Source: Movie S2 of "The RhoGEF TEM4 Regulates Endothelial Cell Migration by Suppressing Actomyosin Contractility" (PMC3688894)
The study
The authors use shRNA to lower TEM4, an activator of Rho family GTPases, in primary human umbilical vein endothelial cells (HUVECs), and examine cell migration, the actin cytoskeleton and cell-substrate adhesions.

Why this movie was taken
It is the TEM4 knockdown example in the single-cell migration assay, to be compared with a separate movie of cells carrying a non-specific control shRNA. Cells were infected with lentivirus encoding TEM4 shRNA #3, plated sparsely on a gelatin-coated dish and left to attach overnight in growth medium. Single panel of transmitted light, with no fluorescent marker shown: the caption says bright field, the methods say 20x phase contrast (Nikon Biostation IM). One frame every 5 min for 2.5 h (31 frames); no clock is printed. Scale bar 10 µm according to the caption. In the assay, cells were tracked by their centroid; cells that divided, left the field or touched another cell for more than three frames were not tracked.

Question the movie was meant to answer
How do individual endothelial cells with reduced TEM4 move over 2.5 h, in path, direction and distance from their starting point?

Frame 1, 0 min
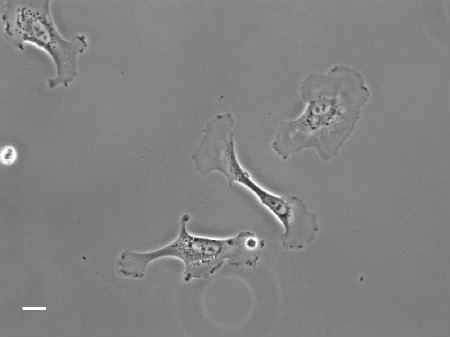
These are isolated human endothelial cells crawling on gelatin, with no neighbours to impose a direction, so each must set its own front and rear. In migrating cells generally, Rac-driven actin polymerisation pushes out thin lamellipodia, integrin adhesions grip the matrix, and RhoA-driven actomyosin contraction matures adhesions, restrains extra protrusions and pulls in the rear. TEM4 activates Rho-family GTPases, so lowering it could disturb this balance; the experiment asks how that alters each cell's path, directional persistence and net displacement.

At the start the cells are attached and spread, but most lack a single clear front. One is bipolar, with broad thin lamellae at opposite ends of a narrow, thick body and its nucleus nearer one end, so two potential fronts may be competing. The cell below it is multipolar: its arms end in dark, probably ruffling margins, and smooth concave edges between them suggest cortex under tension between adhesion sites. A third is spread into a wide, flat sheet around its nucleus. The fourth, partly outside the field, also has several protrusions. A small, round, phase-bright body lies apart, probably a detached or dying cell. One frame cannot show which protrusions will win, or attribute these shapes to TEM4 loss.

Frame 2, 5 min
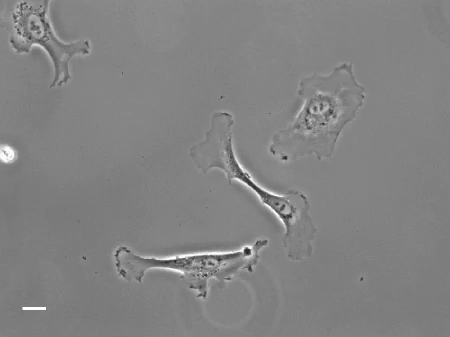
The multipolar cell resolves one of its competing ends by letting go. Its narrow upper arm is gone within 5 min, and the margin it occupied is now one taut, nearly straight edge. The adhesion at that tip probably failed under actomyosin tension, although protease-driven adhesion disassembly could do the same. The nucleus and body shift several micrometres away from the lost arm, toward the side where a ruffling process now reaches further out. This cell can therefore still contract and release at least some adhesions, so any effect of TEM4 loss is not a complete block on either.

The bipolar cell has not chosen a front. It keeps both lamellae and remodels them: the one farther from the nucleus narrows, while the nuclear-end one draws in along its outer side and extends at its lower tip. The nucleus edges toward that lamella. The flat cell pulls parts of its margin inward, leaving pointed corners that are probably still anchored, but its nucleus barely moves.

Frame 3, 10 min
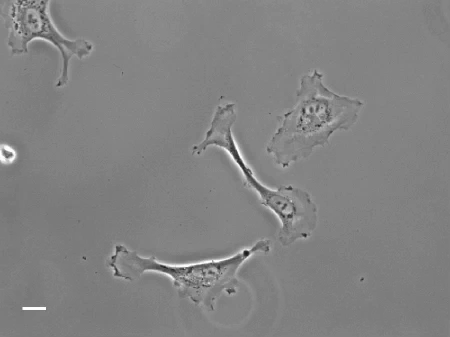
The cells keep extending and withdrawing lamellae faster than they move their bodies. The bipolar cell's far lamella collapses from a broad sheet into a narrow one with dark, probably ruffled margins and a pointed side arm, yet its far tip still reaches slightly outward. At the nuclear end, the lower tip that had just extended pulls back, while the sheet fills out toward the opposite side. The nucleus barely moves, so neither end has won. Weak or short-lived adhesion under new protrusions could explain this reversal, but so could fluctuating Rac activity.

The multipolar cell's body and nucleus shift toward the ruffling side process, which broadens. Its opposite edge bows inward between two anchored ends, as expected of a contractile cortex. One end arm loses its side ruffles and thins but holds at its tip.

The flat cell withdraws its upper lobe, leaving a concave edge between two points, and advances slightly on the opposite side. Its nucleus shifts modestly that way, an early hint of polarity.

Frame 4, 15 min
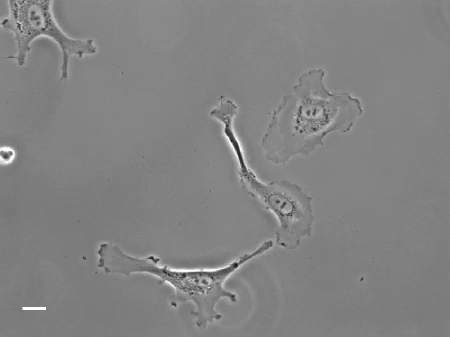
The bipolar cell now begins to turn one former front into a tail. Its far lamella loses the side arm and collapses to a small ruffled fan on a thin, phase-dark stalk, while its tip stays nearly in place. The adhesions beneath the sheet have probably let go, with the distal ones holding as contraction gathers the cytoplasm. The nuclear-end lamella remains broad, but its outer edge does not advance and the nucleus stays put, so polarity has yet to become translocation.

The multipolar cell instead feeds several fronts: its lower process extends about 8 µm and one end arm about 5 µm. The other arm nearly meets the bipolar cell, though contact is not clear. The nucleus moves about 4 µm, between the two main protrusions. Protrusion is thus vigorous but divided.

The flat cell replaces its pointed corners with smooth lamella and refills its upper lobe while advancing one side. Its nucleus barely shifts, weakening the earlier hint of polarity.

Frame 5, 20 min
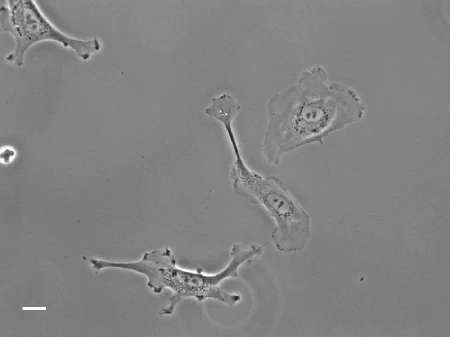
The multipolar cell abandons the lower process it had just extended, so that protrusion did not become a stable front. The process pulls back by roughly 10 µm, and the left arm collapses from a sheet to a thin stalk still held at its tip. New ruffling lamellae spread on both sides of that stalk's base, and the nucleus moves about 5 µm toward them. Adhesion loss and contraction probably recycle cytoplasm and membrane into the new protrusions. The arm facing the bipolar cell draws back slightly but fans out, leaving a fine thread, probably a retraction fibre. Contact-induced withdrawal is possible, but no contact is evident.

The bipolar cell's stalk thins further, yet its end fan refills and new lamella spreads at the stalk's base. With the nucleus shifting little, my earlier reading of this end as a tail was premature.

The flat cell fills the notch between its upper lobes and pulls its lower margin taut, but its nucleus stays nearly in place.

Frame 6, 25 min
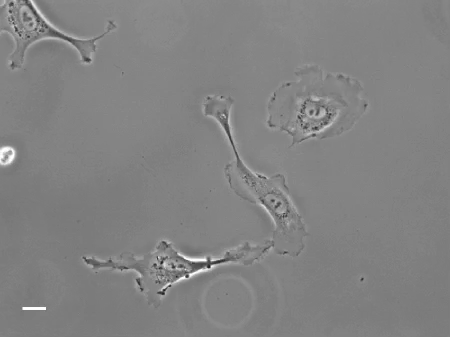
The multipolar cell makes its first large body movement, apparently by losing a restraint rather than extending a new front. Its lower process on the side nearer the bipolar cell is gone, replaced by one taut edge, and the nucleus moves about 10 µm away from it toward the ruffling lamellae. Contraction probably pulled the body once those adhesions failed. Thin lamella now spreads along the left arm and at the lower corner. The opposite arm narrows to a dark stalk, but its end fan re-extends along the line of the earlier thread and now appears to touch the bipolar cell's lamella. That weakens the idea of contact-induced withdrawal.

The flat cell withdraws its long lower corner by roughly 14 µm and becomes a rounder sheet, ruffling along much of its edge; its nucleus shifts only about 3 µm, away from that corner. The bipolar cell broadens the lamella at its stalk's base, but its nucleus hardly moves, so its polarity remains unresolved.

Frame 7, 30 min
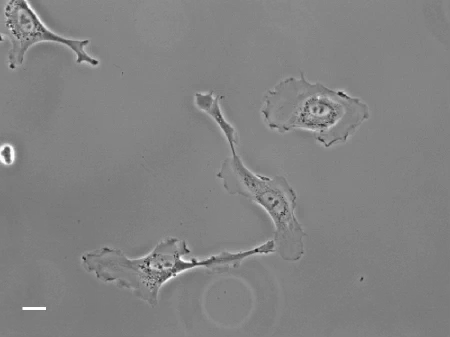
The multipolar cell converts the arm farthest from the bipolar cell from a stalk into a broad lamella. Its tip does not advance, so this is probably Rac-driven actin spreading sideways from a held adhesion. A second ruffling sheet opens beside the nucleus, which moves a further 6 µm or so in the same direction as before, so the body keeps translocating toward a tip that stays put. The opposite arm loses most of its end fan and narrows, yet its tip holds beside the bipolar cell's lamella. That lamella still extends about 2 µm, so neither cell shows clear contact repulsion. The held arm probably acts as a tether, though it has not stopped the body.

The bipolar cell shrinks its far fan while thickening the stalk behind it, as though cytoplasm were flowing back, but the tip shifts outward. Side lamellae also spread near the nucleus, so protrusion remains divided.

The flat cell trades its upper lobe, leaving a probable retraction fibre, for a new lower lamella with little nuclear displacement. The fourth cell drops one side branch and extends its neighbour about 4 µm.

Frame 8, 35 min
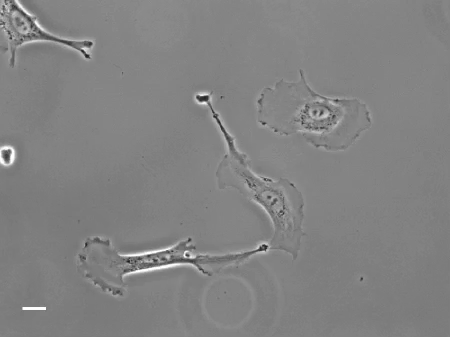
The multipolar cell has consolidated into its first clear front-rear shape. The lamella farthest from the bipolar cell fans into a crescent and advances about 2 µm, while the lower corner and most of the sheet beside the nucleus collapse. The body becomes a thick band with taut sides, suggesting that contraction has withdrawn side protrusions and aligned the cell. The nucleus moves only 2-3 µm toward the crescent. Behind it, the tethering arm's tip recoils about 4 µm into a dark knob, leaving a fine probable retraction fibre toward its neighbour; the arm still holds. A small dark body that has sat on the cell's upper edge since about 20 min now looks round and phase-bright; it is probably a surface bleb or attached particle rather than a new macropinosome.

The bipolar cell gathers its far fan into a thick knob on a thin stalk, reviving the tail interpretation, although the tip stays anchored. Lamella advances about 3 µm beside the nucleus, which stays put. The flat cell rebuilds its lower lamella and pulls its upper edge taut without translocating. The fourth cell withdraws its forked arm as its nucleus shifts about 3 µm away, consistent with early rear retraction.

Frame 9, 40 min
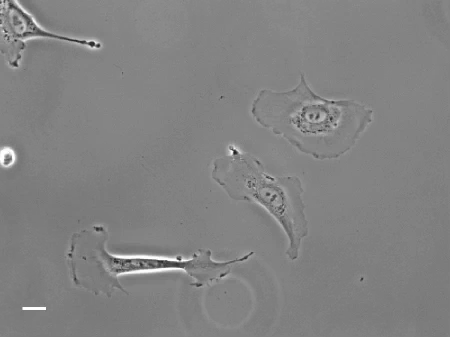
The bipolar cell finally releases its long stalk, but losing this restraint does not carry the cell forward. The knobbed end recoils about 26 µm to a small dark remnant, so the distal adhesions probably failed under stored tension. Rear release therefore still works here, as the tail reading predicted. Yet the nucleus moves only about 2 µm, while lamella broadens at the old stalk's base and the opposite end narrows to a taper. Recovered membrane and cytoplasm may be feeding the new sheet, and polarity may be reversing.

The multipolar cell does translocate: its crescent advances about 4 µm and its thick body and nucleus follow by about 5 µm. Its rear tip recoils about 5 µm, clearly separating from the neighbour, but a ruffling fan opens at the arm's base, so protrusion is not confined to the front. The small body on its upper edge is dark again and still in place, so its brightening was brief and says little about uptake.

The flat cell extends its lower lamella about 4 µm with little nuclear movement. The fourth cell's fork becomes one thin, beaded process whose tip reaches slightly outward, so the rear is not yet released.

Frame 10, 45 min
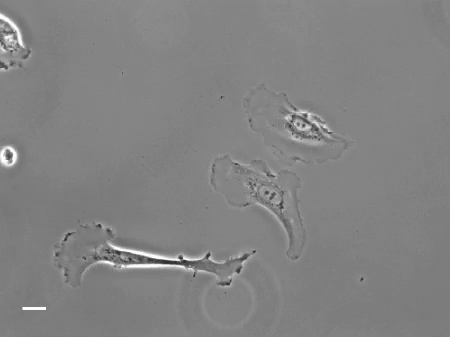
The flat cell polarises and translocates for the first time, with rear collapse and new protrusion occurring within the same 5 min. Its anchored upper point disappears and the sheet behind it crumples into a thick, wrinkled ridge beside the nucleus, so adhesions there probably failed under actomyosin tension. The nucleus moves about 7 µm away from this edge while thin lamella spreads ahead toward the bipolar cell. Released membrane and cytoplasm may help feed that front.

The fourth cell completes its rear release: its beaded process, roughly 30 µm long, is gone and the body shifts out of the field with a thickened trailing edge. Strong recoil therefore occurs in several knockdown cells.

The multipolar cell's crescent advances about 5 µm and its nucleus follows, but the rear tip holds, so its body stretches thinner. Its rear fan shifts toward that tip rather than retracting, leaving a competing protrusion. The bipolar cell absorbs its stalk remnant into a smoother lamella but still barely moves.

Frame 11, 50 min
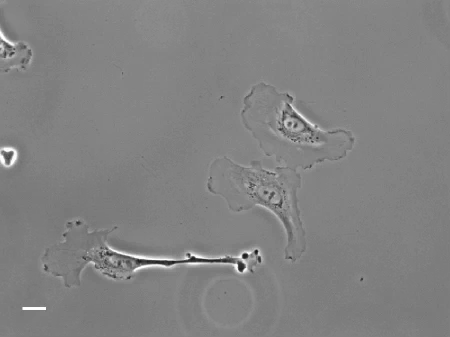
The multipolar cell strengthens its front-rear polarity: its rear fan collapses while its front advances about 5 µm, and the nucleus follows by a similar 4-5 µm. The fan that had competed with the front becomes a thin, phase-dark stalk with rounded knobs at its end, probably cytoplasm gathered by contraction after adhesions beneath the sheet let go. The tip still holds, so the cell stretches rather than freeing its rear. Polarity remains imperfect: the front breaks into lobes and a small ruffling sheet opens beside the nucleus.

The flat cell moves its nucleus about 4 µm, but toward its upper lobe rather than straight ahead. Its wrinkled ridge smooths into a taut, concave edge between two broad lamellae, suggesting that the collapsed material has been reabsorbed and protrusion is split again. Its lower lamella now appears to meet the bipolar cell, which stays in place without obvious withdrawal. The fourth cell spreads a ruffling lamella from its former trailing edge, so rear release did not suppress protrusion there.

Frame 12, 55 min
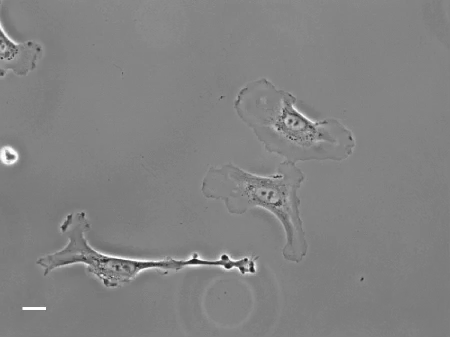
The multipolar cell loses the single front it had built, so its polarity lasted about 20 min. The middle of the crescent collapses and its lower lobe withdraws, leaving two narrow arms with taut, concave edges between them. Their tips still reach 2-3 µm outward, so adhesions there probably hold while those under the intervening sheet fail under contraction. The nucleus shifts only about 2 µm, sideways rather than forward. Thus, the strengthened polarity I described at 50 min did not last. The rear tip draws in slightly but remains extended, and small ruffles appear where the stalk meets the body.

The flat cell withdraws its lower margin about 3 µm while its upper lobe expands by a similar amount. The bipolar cell's upper arm extends into that space and still seems to meet it, so a contact response by the flat cell is possible but unproven. The bipolar cell's adjoining upper edge draws inward as its left lobe advances 2-3 µm. The fourth cell extends its new lamella about 4 µm from its former rear, suggesting a reversal.

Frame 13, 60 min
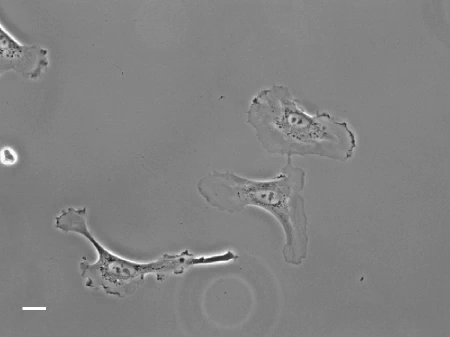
The multipolar cell releases at both ends within the same 5 min, so the two recoils largely cancel and its nucleus moves only 1-2 µm. One of the two arms left from its former front snaps back about 19 µm to a ruffled stub beside the nucleus, as expected if its tip adhesions failed under tension. The other arm thins to a taut stalk but keeps a spreading end fan. At the opposite end the long tether shortens by about 8 µm, and its knobs merge into a thick rod, probably cytoplasm gathered by contraction. Ruffles break out along the tether's base and lamella spreads about 4 µm below the nucleus, so protrusion is again undirected.

The bipolar and flat cells draw apart by a few micrometres but stay joined by a thin thread. This strengthens the case that they were touching and adherent; contact-induced withdrawal is now more plausible, though ordinary retraction could do the same. The flat cell also pulls in its upper lobe by about 5 µm and ruffles strongly on the opposite side, while its nucleus shifts about 2 µm that way. The fourth cell's new lamella advances another 3 µm, supporting reversal.

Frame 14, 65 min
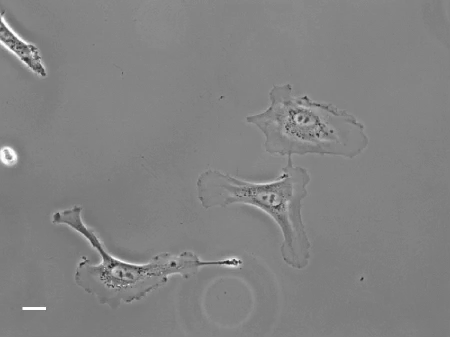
The multipolar cell turns from recoil to spreading: separate ruffles merge into a continuous lamella along the side facing away from its two arms, advancing about 4 µm beneath the nucleus, while another sheet fills the tether's base. The thick rod empties to a thin stalk with a beaded end, yet its tip holds, so its cytoplasm has probably flowed back and may help supply the new sheets. The opposite arm's fan narrows without releasing. Held at both ends, the cell moves its nucleus only about 2 µm, sideways toward the new lamella.

The flat cell repolarises. Its upper-lobe margin collapses to a concave edge between anchored points, the opposite lamella advances about 5 µm, and the nucleus follows by 2-3 µm. The thread to the bipolar cell persists, and that cell barely moves.

The fourth cell's new lamella collapses into a thick, spiky tail, so the reversal I inferred at 60 min did not hold.

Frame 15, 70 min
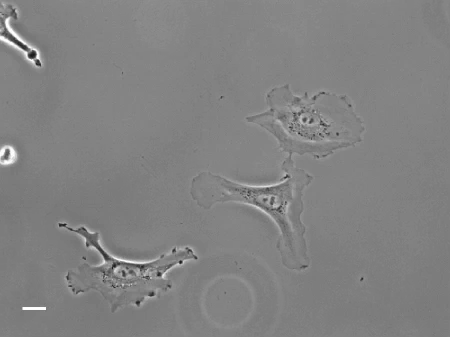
The multipolar cell finally frees the tether that has restrained it since about 25 min, yet gains almost no ground. The tip recoils about 18 µm into a short, ruffled arm, so its adhesions probably failed under tension, but the nucleus moves only 1-2 µm, slightly toward the released side. The tether was therefore not the main restraint. Lamella advances about 4 µm at the opposite end while the remaining arm's fan collapses to a thin process, so protrusion and contraction still pull in several directions.

The flat cell refills the margin that collapsed at 65 min, advancing it by up to about 6 µm, while its lower corner near the pointed arm withdraws. Its nucleus follows about 2 µm. The bipolar cell sends a small lamella along the joining thread, restoring broader apparent contact, which weakens contact repulsion. Its left lobe gains about 3 µm without moving the nucleus.

The fourth cell squeezes its tail into a knobbed stalk with a slightly recoiled tip, while ruffles open beside it.

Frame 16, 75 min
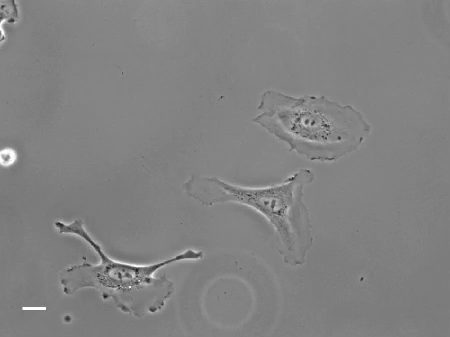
The fourth cell completes a second rear release: its knobbed stalk recoils about 19 µm to a short remnant at the field edge, so the tip adhesions probably failed under stored tension. The ruffling sheet beside it broadens and advances about 2 µm, again on the former rear side, so recoil does not fix direction.

The bipolar and flat cells separate completely. The joining thread is gone and the bipolar cell's small contact lamella has withdrawn, leaving a gap of several micrometres; failed adhesion or contact-induced retraction could explain this. The flat cell draws in its pointed arm about 3 µm, fills its upper notch and advances the opposite side about 2-3 µm, but its nucleus moves only about 1 µm.

The multipolar cell splits its continuous lamella into two lobes around a collapsed, concave margin. The arm freed at 70 min thins into a stalk and reaches out 2 µm to a small end fan, probably re-anchored, so that release was only a brief loss of restraint. Its nucleus moves about 2 µm, toward the opposite side.

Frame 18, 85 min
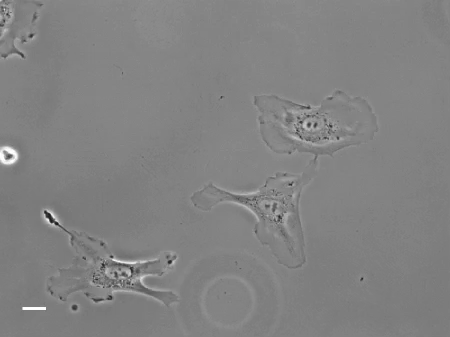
The fourth cell makes its reversal real: lamella from its former rear advances about 10 µm into the field and granular perinuclear cytoplasm appears behind it. My 65 min rejection of that reversal was premature.

The multipolar cell swaps its fronts without moving its nucleus. Its arm toward the bipolar cell recoils about 11 µm, mostly in the first 5 min, into a blunt ruffled stub. The lower sheet beside it first spreads, then collapses to a narrow, taut arm. On the opposite side the left lobe gains about 6 µm, and lamella fans along the upper arm's base, while that arm's tip reaches further out and condenses into a beaded stalk. Recovered membrane and cytoplasm may feed the new sheets.

The flat cell advances to meet the bipolar cell again, then draws back, apparently stretching that cell's arm to a thin link. Their separation was therefore temporary; adhesion persists despite withdrawal, and the bipolar cell opens new lamella beside the contact. Both nuclei shift only about 2 µm.

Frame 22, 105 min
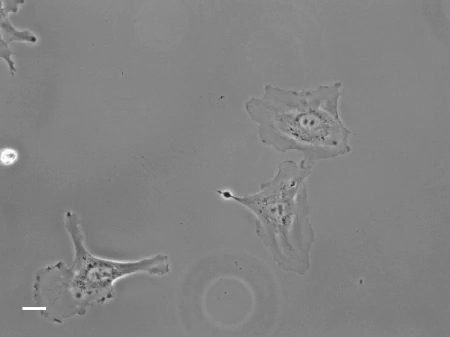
The multipolar cell makes its largest net move since 50 min, shifting its nucleus about 8 µm away from the bipolar cell in two steps, each coinciding with loss of a protrusion. In the first, its beaded stalk recoils as the upper arm bursts into a wide ruffling sheet. In the second, a lamella newly spread between the opposite arms collapses. Adhesion failure probably lets contraction pull the body toward the lamella that survives. That lamella overruns a small dark particle, which moves about 5 µm inward. Retrograde actin flow or uptake could carry it, but the loose particle had shifted a similar distance before the cell reached it, so passive movement remains possible.

The bipolar cell's left lobe narrows, then recoils about 15 µm to a knob; its nucleus moves 3 µm away as lamella fills the opposite flank. Its link to the flat cell holds and broadens, so adhesion outlasts the pulling. The flat cell loses its right lobe within 5 min while filling its upper notch, with little nuclear shift.

The fourth cell's new front breaks into narrow arms and its body withdraws, so the reversal at 85 min was again short-lived.

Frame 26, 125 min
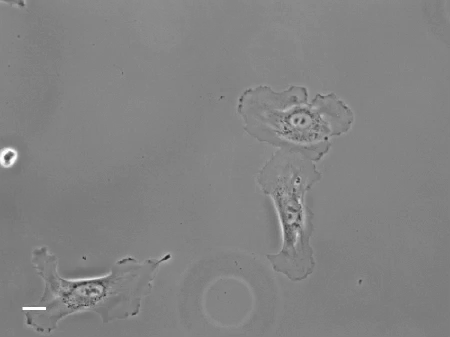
The multipolar cell keeps moving for 10 minutes, though it veers by roughly 45°, then swaps its front. Its nucleus shifts about 8 µm away from its two long arms while both narrow to stalks. The upper stalk then recoils and is gone by 125 min, yet the nucleus has nearly stopped, so its release does not power the move. Meanwhile the leading sheet breaks into narrow lobes, and a new broad lamella spreads along the other arm, whose tip holds throughout. A held tip may thus guide renewed Rac-driven protrusion toward the former rear.

The bipolar cell loses its knobbed tether by 110 min, but moves its nucleus only about 1-2 µm then. It gains most of its roughly 6 µm shift later, as the freed flank becomes taut and the cell elongates. Its upper lamella widens against the flat cell, turning their link into broad apposition, which argues against lasting contact repulsion.

The flat cell collapses its upper point and rebuilds separate lobes, moving about 3 µm. The fourth cell almost leaves the field.

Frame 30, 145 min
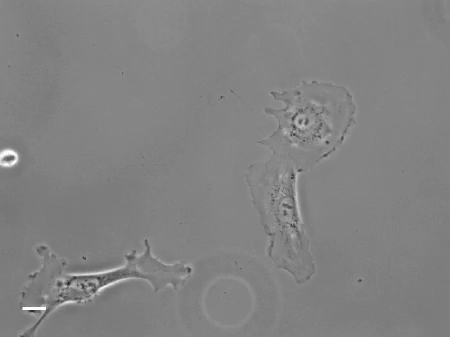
The multipolar cell reorganises into opposing fronts and goes almost nowhere. The sheet along its long arm first collapses, then a side lobe refills it as a fan on a contractile stalk, reaching about 10 µm beyond the old tip by 145 min while its sides thin. The original tip is lost or absorbed by 135 min, weakening my suggestion that a held tip guided renewed protrusion. Meanwhile the opposite arm thins, recoils and spreads again, and a neighbouring lobe becomes a taut tail. The nucleus shifts only about 3 µm.

The flat cell gains a crescent front: its far lobe tapers to a spike and recoils, leaving a probable retraction fibre, while lamella fills the opposite side. Yet its nucleus moves about 1 µm, so polarised shape need not mean movement.

The bipolar cell briefly separates from it near 135 min and rejoins by 140, arguing again against lasting repulsion. It swaps lamella and taut edge between flanks, moving 2-3 µm toward its neighbour and the new lamella. The fourth cell has left the field.

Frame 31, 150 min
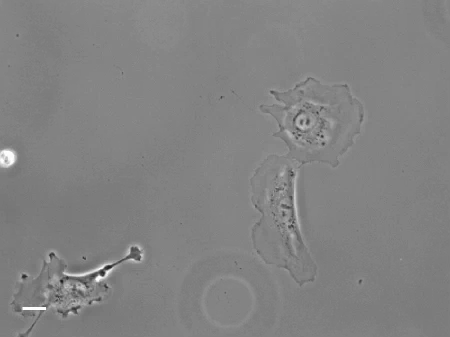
The multipolar cell ends by releasing one of its opposing fronts. The fan reaching toward the bipolar cell recoils about 20 µm into a dark knob on a beaded stalk, near the base of its former side branches. Its distal adhesions probably failed under actomyosin tension while closer ones held. The nucleus shifts about 4 µm away from the recoil, and the opposite lamella gains a similar distance. Ruffling sheet nevertheless opens along the taut flank beneath the nucleus, so even this step lacks one exclusive front.

The flat cell's crescent advances about 3-4 µm and a rear corner withdraws, but its nucleus stays put. The bipolar cell fills its lower flank by about 7 µm, also without translocating, while their contact narrows but holds.

Over 2.5 h, these knockdown cells protrude, contract and release, but rarely keep one front. Loss of a stable front does not always prevent travel: the multipolar nucleus ends about 60 µm from its start, against under 10 µm for the flat and bipolar cells. Prolonged contact probably excludes the joined pair from tracking, and only the control can link this pattern to TEM4 loss.

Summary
These isolated endothelial cells crawl by protruding lamellae, gripping the gelatin and contracting. Adhesion loss then lets anchored arms recoil, and the recovered membrane and cytoplasm probably help supply new sheets. All these steps occur in the knockdown cells, but protrusion and release often happen on several sides at once and frequently fail to move the body.

The multipolar cell loses competing processes, translocates from about 20 to 50 min, and has a clear front from 35 to 50 min. That front splits at 55 min, and from 60 to 85 min the cell protrudes on several sides with little net movement. It moves again between 85 and about 115 min, reorganises into opposing fronts, and releases one at 150 min. The bipolar cell drops its long stalk at 40 min yet hardly translocates. The flat cell polarises at 45 min, then drifts back. These two meet, separate and rejoin from about 50 min onward. The fourth cell releases its rear at 45 and 75 min, reverses twice, and is gone by 145 min.

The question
Partly answered. Using the caption's scale, the multipolar nucleus ends about 60 µm from its start after a path of roughly 90 µm. About 37 µm comes by 50 min, then little by 75 min, then about 20 µm by 150 min, on a fairly straight overall course away from the bipolar cell. The bipolar cell ends 4-5 µm from its start. The flat cell goes about 14 µm by 50 min, partly returns, and ends about 9 µm away. The fourth cannot be followed. On this scale a nucleus is only about 11 by 6 µm, small for a spread endothelial cell, so true distances may be larger; ratios are safer.

In the control movie, at the same printed scale, four readily followed cells end roughly 30-60 µm from their starts. They also change shape, trail long tails and join by threads, so none of these features is specific to knockdown. The near-stationary pair here falls below that range but the multipolar cell does not, and with few cells and frequent contacts in both movies a TEM4 effect on displacement or persistence cannot be judged. The caption of a companion movie says ROCK inhibition restores persistence to TEM4-depleted cells, suggesting that contraction is poorly controlled rather than simply missing.

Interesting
1. Body direction outlasts front shape. The multipolar cell keeps one general course (0, 50, 150 min) while its lamellae turn over. A stable internal axis, or early contact with its neighbour, could bias it. Moderate confidence in the pattern, low in the cause. Test: track nucleus, centrosome and Rac activity in solitary control and knockdown cells.

2. Long, beaded tethers recoil abruptly, often without moving the nucleus (multipolar 50–70 min; bipolar 40 min). Persistent distal adhesions may store tension while the body is anchored elsewhere. TEM4 activates RhoA, B and C in vitro but not Rac1 or Cdc42 (PMC3404065), so its loss could plausibly alter where tension builds. Recoil is certain; the mechanism is a guess. Test: image paxillin and myosin, use traction microscopy, and rescue with shRNA-resistant TEM4.

3. The flat and bipolar cells repeatedly rejoin after separating (apparent contact at 50 min, apart at 75, joined at 150). Cadherin-like adhesion may outcompete contact repulsion. Control cells also meet and stay linked by thin threads, so this need not depend on TEM4 loss. Fairly sure they adhere; the molecule is a guess. Test: image or block VE-cadherin in control and knockdown pairs.

